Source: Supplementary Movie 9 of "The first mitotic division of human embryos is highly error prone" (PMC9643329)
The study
The authors film chromosomes in living human embryos donated to research, either from an egg-share programme or deselected during fertility treatment, through the first embryonic divisions. Most embryos were labelled with the DNA dye SiR-DNA after removal of the zona pellucida (the outer coat).

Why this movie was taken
It belongs to a small control set testing whether the dye or zona removal affected what was seen. A deselected IVF embryo that appeared unfertilised at the check (0PN, delayed fertilisation; embryo 3467_2) was instead injected with mRNA encoding H2B-mCherry, which labels chromosomes, and incubated for 3 h before imaging. Spinning disk confocal; the methods give 48 sections 1.5 µm apart, every 15 min. Single panel, apparently inverted greyscale (darker = more H2B-mCherry). A clock (hours:mins) reads 05:15 in the last frame; none is printed in the first, so its time is unsure. No scale bar is visible.

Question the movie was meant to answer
How do the chromosomes behave during the first mitosis in an embryo labelled this way?

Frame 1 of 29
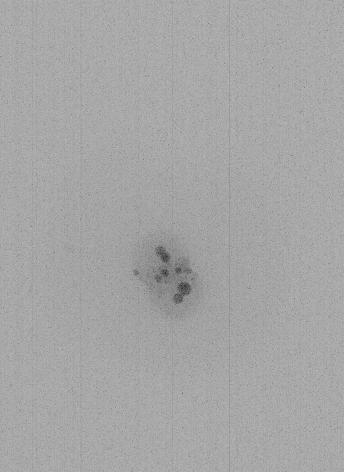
This is a human zygote at, or approaching, its first mitosis. After fertilisation, maternal and paternal genomes normally sit in two separate pronuclei. Their envelopes break down, microtubules gather the two chromosome sets onto a spindle, and the sisters separate at anaphase into two cells. In human embryos this division is known to be error-prone, and stray chromosomes often end up in extra small nuclei. This embryo had no pronuclei when checked, so its fertilisation was late and its parental genomes are not confirmed here. Injected mRNA is translated into H2B-mCherry, which is built into nucleosomes and so reports chromatin. The control asks whether chromosomes behave similarly without SiR-DNA.

At this moment the genomes most likely still lie in two touching pronuclei. Diffuse H2B-mCherry fills a bounded, slightly waisted oval about 40% as long and just over a quarter as wide as the much fainter whole cell, which fits soluble histone imported into nuclei; pronuclei formed after the check would explain the 0PN score. Inside lie about nine or ten distinct round bodies of unequal size, plus fainter grains. The largest is about 6% of the cell's width, roughly 7 µm if the zygote is about 115 µm across, so each is probably a nucleolar precursor body rather than a nucleus. In zygotes such bodies are ringed by heterochromatin (PMC9853468), and overexpressed H2B can lodge in nucleoli of cultured cells (PMC6165600), so bound and unbound histone may both contribute. Envelopes and nucleoli are unlabelled, and condensing chromosome clusters remain possible from one frame.

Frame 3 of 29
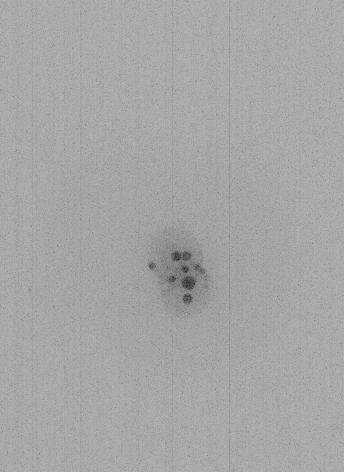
The genomes stay in interphase or early prophase within the two apposed pronuclei over this interval, about 30 minutes if every 15-minute time point is shown. The dense bodies neither merge nor align, so no spindle is gathering chromosomes yet. They do rearrange: the largest and its smaller partner, touching before, now have a clear gap between them, and two upper bodies lie side by side after appearing far apart midway, though identities are uncertain at this sampling.

The movement is uneven. Bodies in the upper pronucleus shift by up to about 9% of the cell's width in one step, roughly 10 µm, while those in the lower one move by about 3 µm or less. Nucleolar precursor bodies in human pronuclei are reported to migrate at about 4 µm per hour on average (PMC9853468), so the upper pronucleus has probably turned as well, carrying its contents past the line of sight. The bodies remain round, smooth-edged and mottled inside an almost unchanged pronuclear outline, which favours nucleolar bodies with H2B-mCherry over condensed chromosome clusters. The peripheral body's stronger signal could be histone loading or a focus change. Nuclear envelopes are not labelled.

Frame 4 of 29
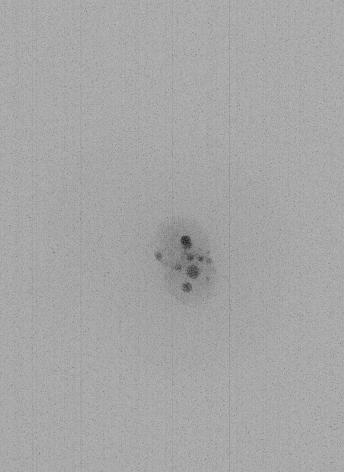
The two pronuclei stay intact, and over this one step (15 min if every time point is shown) their contents have not begun to align. The pair moves together by about 5% of the cell's width, roughly 6 µm, while the outline of the whole cell moves only about a quarter as far. Most of the displacement is therefore the pronuclei shifting within the cytoplasm, or rolling with it, rather than the embryo drifting. Microtubules are known to move pronuclei in zygotes, but they are unlabelled here. The largest body, its lower partner and the small central ones keep nearly the same spacing and their rounded, mottled look, as expected of nucleolar bodies carried inside a nucleus.

The exception is the upper pair: two side-by-side bodies now appear as one elongated, more intense body with a hint of two parts. One has probably come to overlie the other along the viewing axis as the upper pronucleus turns; close apposition or fusion is possible, since nucleolar precursor bodies can fuse, and re-separation would argue against it. The peripheral body keeps its place on the rim of the upper pronucleus, so it may be a nucleolar body or chromatin against the envelope; a small extra nucleus is possible.

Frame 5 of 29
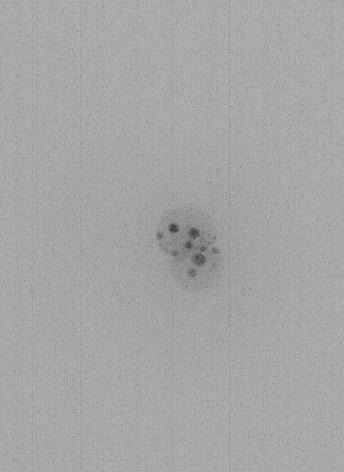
The pronuclei remain intact, and the upper pair settles one earlier question: the single elongated mass has resolved into two round bodies with a wide gap, so overlap along the viewing axis or brief contact explains it better than fusion. The left-hand bodies now lie further from the largest one, while the largest and its lower neighbour keep nearly the same spacing. That fits the upper pronucleus turning against the lower one better than a spindle drawing chromosomes to a plate. Independent migration of nucleolar bodies within each pronucleus remains possible. The rounded, mottled outlines persist, with no sign of congression, and the pair keeps shifting within the cytoplasm faster than the cell's own outline.

A faint curved rim now runs from the peripheral body to a small body below it, giving the haze a clearer two-lobed look. It is probably the edge of the upper pronucleus, where chromatin lies against the envelope and the soluble H2B-mCherry inside stops abruptly. The lobes are too small to be cells, because together they span only about 40% of the much fainter outline of the whole zygote. Without an envelope marker, the rim's identity is inferred.

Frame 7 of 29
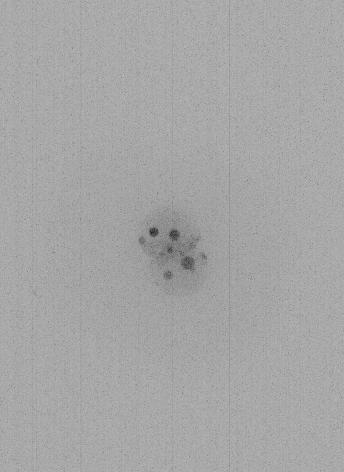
The zygote still shows no congression, and its two pronuclei now turn against each other. The two dense bodies, the central body and the peripheral body of the upper pronucleus keep almost the same arrangement as the pair shifts back within the cell. In the lower pronucleus the largest body moves away from its neighbour, and their gap widens after holding nearly constant earlier. One set staying rigid while the other rearranges fits rotation of the lower pronucleus; migration of nucleolar bodies inside it remains possible. The haze is more clearly pinched between the lobes, as expected where two round nuclei press together.

Several of the smallest bodies, near the junction and the right edge, have faded or look like scattered grains. These may be chromosomes beginning to condense at the pronuclear interface, where chromatin and nucleolar bodies are known to cluster in human zygotes, helping the parental genomes to unite (PMC9853468). They could instead be small bodies leaving the sharp sections. The large bodies and the bounded haze of soluble H2B-mCherry persist, so the nuclear envelopes have probably not yet opened, and entry into mitosis is not yet shown.

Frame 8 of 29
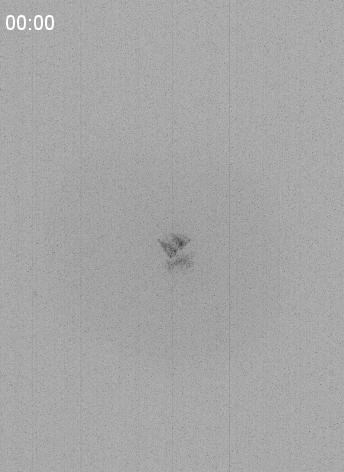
At the point where the movie's clock starts (00:00), the zygote has entered mitosis and its pronuclear envelopes have opened. The bounded two-lobed haze and the round bodies are gone, and H2B-mCherry now marks condensed chromosomes in two or three angular, ragged clusters. The signal concentrated at the centre falls by about three quarters, while the cytoplasm of the whole cell becomes about a fifth brighter. That is what release of unbound histone through opened envelopes would produce, and it suggests that much of the label in the round bodies was not bound to chromosomes. The cell's position and outline hardly change, so this follows directly from the previous state rather than after a break.

Two denser arms meet in a V, and a fainter patch lies across a narrow gap. This suggests prometaphase, with chromosomes drawn inward but not in one plate. The V and the patch lie along the same axis as the former pronuclei, so they could be incompletely united parental sets; in bovine zygotes, two spindles first form side by side around the two genomes (PMC8563290). A multipolar arrangement is also possible. Tubulin and parental identity are unlabelled, so the spindle is inferred.

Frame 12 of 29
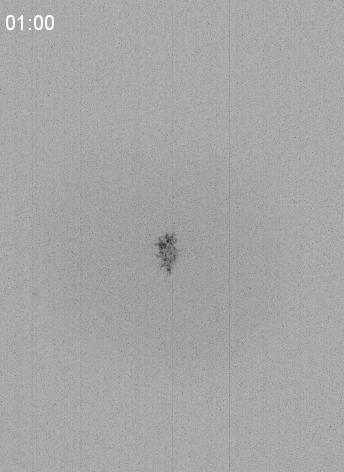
The zygote draws its chromosomes into one group, most likely as spindle microtubules capture them and kinetochore motors pull them toward a shared equator. This happens mostly in the first 15 minutes: the V-shaped clusters and separate patch come together with only a notch between them, and by 00:30 they form one elongated mass. Because the gap closed, separating chromosomes can be excluded as the reading of 00:00. Two parental sets uniting remains plausible, but H2B-mCherry cannot distinguish them.

From 00:30 to 01:00 progress is slow. The mass stays broad and ragged, with short arms projecting and no sharp plate, so this looks like prometaphase or an imperfect metaphase, possibly held by unattached kinetochores. Its grains become more distinct, probably through further compaction or histone loading. Part of the narrowing could be tilt. A faint, undivided haze of unbound H2B-mCherry fills the whole cell around the central chromosomes, as expected for a single zygote whose pronuclei have just opened.

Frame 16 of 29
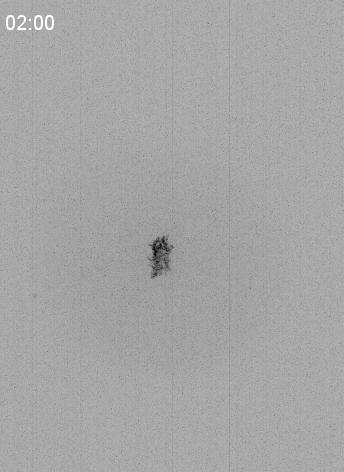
The zygote holds its chromosomes in one mass for another hour without separating sisters, so it is still in prometaphase or a loose metaphase at least two hours after the clock started. Human zygotic mitosis is known to be slow compared with somatic divisions. The mass broadens by 01:15 and never tightens into a thin plate. Short arms project from its sides in a different pattern at each time point, so chromosomes are probably still being pushed and pulled, with some arms hanging outside the plate. Unattached kinetochores may be keeping the checkpoint active, but neither attachment nor checkpoint state is labelled.

H2B-mCherry is stronger than at 01:00, mostly from the first 15 minutes, and stays denser at one end; compaction, histone loading or a change in tilt could each contribute. At 02:00 the fainter end hints at two parallel strands. This could be early sister separation, but the other end remains joined, so folding or tilt of the plate is at least as likely. No chromosome is clearly detached.

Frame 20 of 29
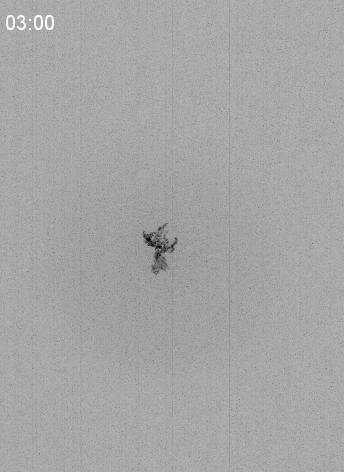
The zygote is now pulling its chromosome mass out of shape, probably because spindle forces act along more than two directions. Little changes until 02:30: the chromosomes stay in one block, and the two strands hinted at 02:00 persist but do not move apart, so sister separation had not clearly begun then. By 02:45 the denser end loosens and sends out longer arms. By 03:00 it has splayed into diverging branches joined by a narrow waist to a fainter fan.

In other cells, a branched plate like this often reflects a tripolar or multipolar spindle, in which chromosomes line up between several poles. That is the likeliest reading here, but tubulin is unlabelled. The quick change after hours of slow progress also fits early, disordered anaphase, with arms trailing between separating chromosomes; a bipolar plate twisting and tilting is less likely. The branches remain connected, with no distinct daughter sets, and the faint cytoplasmic haze shows no division.

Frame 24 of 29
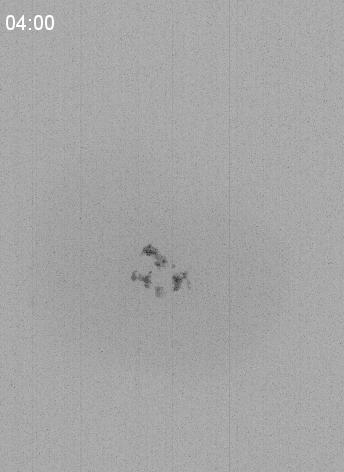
The zygote has separated its chromosomes in several directions at once, which most likely marks a multipolar anaphase. The branched plate persists through 03:15, so it was probably a multipolar metaphase rather than the early anaphase I offered as an alternative at 03:00; in another human zygote, a Y-shaped plate sat on a three-pole spindle (PMC11199590). At 03:30 the mass is softer but still together. By 03:45 it has opened into a ragged ring of small clusters around a chromatin-poor centre, so the main separation took about 15 minutes after more than three hours of slow rearrangement. Cohesin cleavage would explain such an abrupt release, though neither sisters nor spindle poles can be seen directly.

At 04:00 the chromosomes form three main groups, plus a fainter block and a small isolated body, which may be lagging chromosomes. The groups' smoother edges suggest that telophase clustering is beginning. A tilted bipolar anaphase with many laggards remains possible. The cell has also begun cytokinesis: in the faint cytoplasmic H2B-mCherry, its nearly round outline has lengthened, and a furrow now notches one side to about 7% of the cell's width. This comes four hours after envelope breakdown, against a mean near two and a half hours in dye-labelled human zygotes (PMC11199590).

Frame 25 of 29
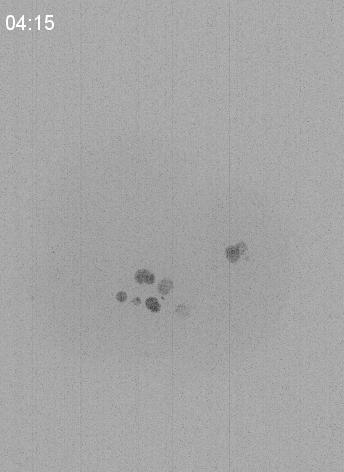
The zygote is leaving mitosis and packaging its scattered chromosomes into many separate nuclei instead of one per daughter. In 15 minutes the ragged clusters of 04:00 have become about seven or eight smooth, round, mottled bodies of unequal size, including two very small ones. Envelopes probably formed around each chromosome group where it lay, while chromatin began to decondense; in other cells, chromosomes too far apart at mitotic exit are enclosed separately as micronuclei. The envelope itself is unlabelled.

One body with a fainter partner now lies far from the rest, probably the group from that side of the ring, carried off by late spindle elongation and cytokinesis. It holds only about a quarter of the visible nuclear signal, so the split looks unequal.

Cytokinesis is advancing. The furrow has deepened to about 9% of the cell's width and sets off the bulge holding the distant body from a second bulge in which no nucleus is visible; the other nuclei lie in a third region. This hints at cleavage into three parts, which fits a multipolar division, but two daughters with one distorted outline remain possible. In one human series, only one of five zygotes with multipolar segregation divided directly into three or more cells (PMC11199590).

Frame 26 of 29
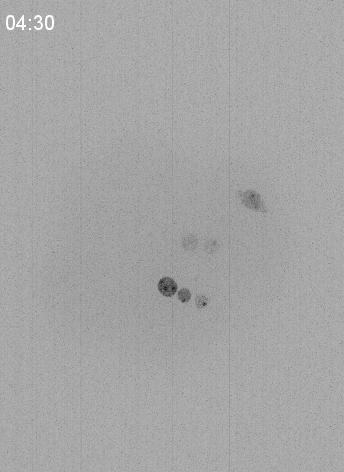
The embryo's new nuclei are growing and decondensing as interphase begins. The largest is now a smooth sphere about a fifth or more wider than the largest bodies at 04:15, with finely speckled H2B-mCherry and a few dense foci, and two smaller neighbours each hold a dense spot. Envelopes are probably complete enough to import protein and swell; the foci may be new nucleolar precursor bodies taking up H2B-mCherry, like the much larger bodies in the pronuclei, or chromatin still compact around them.

About six bodies are visible, down from seven or eight. The paired bodies at 04:15 could have merged into the large sphere, but the whole arrangement has turned and shifted, so individual nuclei cannot be followed. Overlap or loss from the imaged sections is at least as likely, particularly with two nuclei so faint.

The distant nucleus has drawn out into pointed ends. Trailing chromatin or microtubule pull could stretch it, as could small partners pressed against it. The cell's outline stays uneven, with shallow indentations on different sides in place of the single deep notch. Cytokinesis is therefore probably still under way while the embryo turns, but the haze does not show which nuclei share a cell.

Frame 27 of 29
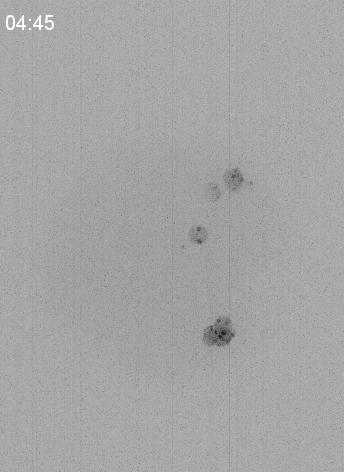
The embryo stays in early interphase with its genome split among about six nuclei, and their decondensation continues. H2B-mCherry now looks more dispersed and speckled in several nuclei, while a few dense foci remain, two of them in the middle nucleus. These are probably forming nucleolar precursor bodies with histone or compact chromatin at them, though no nucleolar marker is present.

The nuclei rearrange strongly. About three overlap in a lobed cluster at one end, while the others lie apart from it. The cluster is probably the large sphere and its two neighbours, seen from a new angle as the embryo turns: its total signal matches theirs within a few per cent. Close packing is possible, but overlap in the image does not show fusion. If so, that cluster holds about 60% of the visible nuclear signal, and chromatin is shared less unequally between the territories than it appeared at 04:15.

No nucleus now has pointed ends. If the upper one is the former distant nucleus, it has rounded up, so the stretching was temporary or came from overlapping partners. Tiny specks beside two nuclei could be micronuclei. The cytoplasmic haze now has a notch between the upper nuclei and the lower cluster, which fits a cleavage plane separating them and supports their being in different daughter cells.

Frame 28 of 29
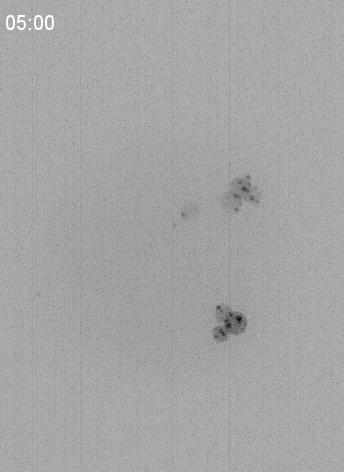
The embryo remains in interphase with its genome divided among about six or seven nuclei, and the lower cluster now shows that crowding had not fused them. That cluster opens into one large, dense nucleus with two smaller ones pressed against it, so at 04:45 they were overlapping or closely packed. The upper pair does the reverse, closing its gap and overlapping, with a possible third faint lobe. Both changes fit each group turning in place, probably within separate daughter cells, because the notch in the cytoplasmic haze persists between the two groups; no membrane between them is visible.

The middle nucleus keeps its tiny speck at nearly the same offset although both have moved, which supports a real micronucleus nearby. This nucleus is much fainter, probably partly outside the imaged sections, because the lower nuclei stay strong. Elsewhere, H2B-mCherry marks discrete foci on paler chromatin. The lower cluster gains about a fifth in total signal and its densest foci strengthen, so the nuclei are probably importing new histone, some of it collecting at nucleolar bodies, as well as decondensing.

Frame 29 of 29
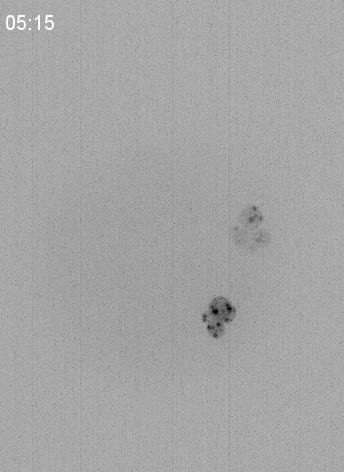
The embryo ends the movie in interphase with its chromatin in at least five or six nuclei, now gathered into two separate groups. The middle nucleus is no longer apart: it has probably joined the upper pair, where three nuclei now sit together, although it could instead have left the imaged sections. Its speck is not distinguishable, so that micronucleus remains unconfirmed. The lower nuclei overlap again and the groups lie closer together, which fits continued turning better than fusion. Two clusters would suit two multinucleated daughter cells. The outline has become rounder and its notch is no longer distinct, so daughters may have pressed together, the view may have turned, or cleavage may have regressed.

H2B-mCherry shows stronger dense foci, especially in the lower group, whose total signal rises by about a quarter in this step. Residual compact chromatin alone would not intensify, so these are probably nucleolar precursor bodies gathering imported H2B-mCherry or chromatin, though depth could contribute.

For the control question, this embryo scattered its chromosomes and built several nuclei under H2B-mCherry labelling, so SiR-DNA is not required for such errors. One deselected, late-fertilised embryo cannot show how often they occur or exclude effects of injection or imaging.

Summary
The zygote packages its parental genomes in separate pronuclei, then uses a spindle to gather and divide the chromosomes. At the start, two touching lobes of H2B-mCherry, together about 40% as long as the much fainter whole cell, are probably two apposed pronuclei formed after the 0PN check. The round bodies inside are best read as nucleolar precursor bodies carrying H2B-mCherry, and they shift as the pronuclei turn. By 00:00 the lobes are gone, the central signal has fallen by about three quarters and the cytoplasm has brightened, as nuclear envelope breakdown predicts.

Two or three condensed clusters united by 00:30. The chromosomes stayed in a broad, ragged mass until about 02:30, branched by 03:00, and separated abruptly between 03:30 and 03:45. A cleavage furrow notched the cell by 04:00 and deepened by 04:15, when the chromosomes had formed several unequal nuclei. These swelled, decondensed and regrouped until 05:15. Spindle, envelopes and cell boundaries are unlabelled; the number of daughter cells and whether cleavage finished are not resolved.

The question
Partly answered. The chromosomes congress quickly but imperfectly (00:00–01:00, frames 8–12), remain in a loose plate (frame 16 at 02:00), branch (frame 20 at 03:00), then scatter in several directions (frames 23–24, 03:45–04:00). They are enclosed in multiple nuclei (frames 25–29) while the cell begins to cleave (frames 24–25), so this division is clearly abnormal in outcome. A multipolar spindle is the best explanation, supported by a human zygote in which a Y-shaped plate sat on a three-pole spindle (PMC11199590), but a disordered bipolar anaphase remains possible, and individual lagging chromosomes cannot be confirmed. Such errors therefore do not require SiR-DNA. One deselected, late-fertilised embryo cannot give error rates or exclude effects of injection, zona handling or illumination.

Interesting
First, by frame 7 small chromatin grains lie near the junction of the two lobes. They could be condensing chromosomes clustering where pronuclei meet, which is known to help unite parental genomes in human zygotes (PMC9853468). The angular clusters at 00:00 lie along the axis of the former pronuclei and might be incompletely united parental sets. Confidence: high for pronuclei, low for parental identity. Lamin and tubulin imaging, with allele-specific DNA labelling, could test this.

Second, the plate branched by 03:00, about 30 minutes before anaphase, so spindle geometry may have set the later scatter. At 04:15 the outline hints at three bulges, one without a visible nucleus. Confidence: moderate for the branching, low for three-way cleavage. Imaging tubulin, pole proteins and membrane with kinetochores would show whether extra poles persist, whether attachments satisfy the checkpoint and how many cells form.

Third, the upper nuclei remain fainter than the lower ones at 05:15, while dense foci strengthen, most clearly in the lower group, as nuclear signal rises. Unequal DNA content, depth, or different import could explain the difference; the foci are probably nucleolar precursor bodies gathering histone or compact chromatin. Confidence: low. Summed-volume H2B measurements, single-nucleus sequencing, and lamin, import-reporter and nucleolar labels would distinguish these.

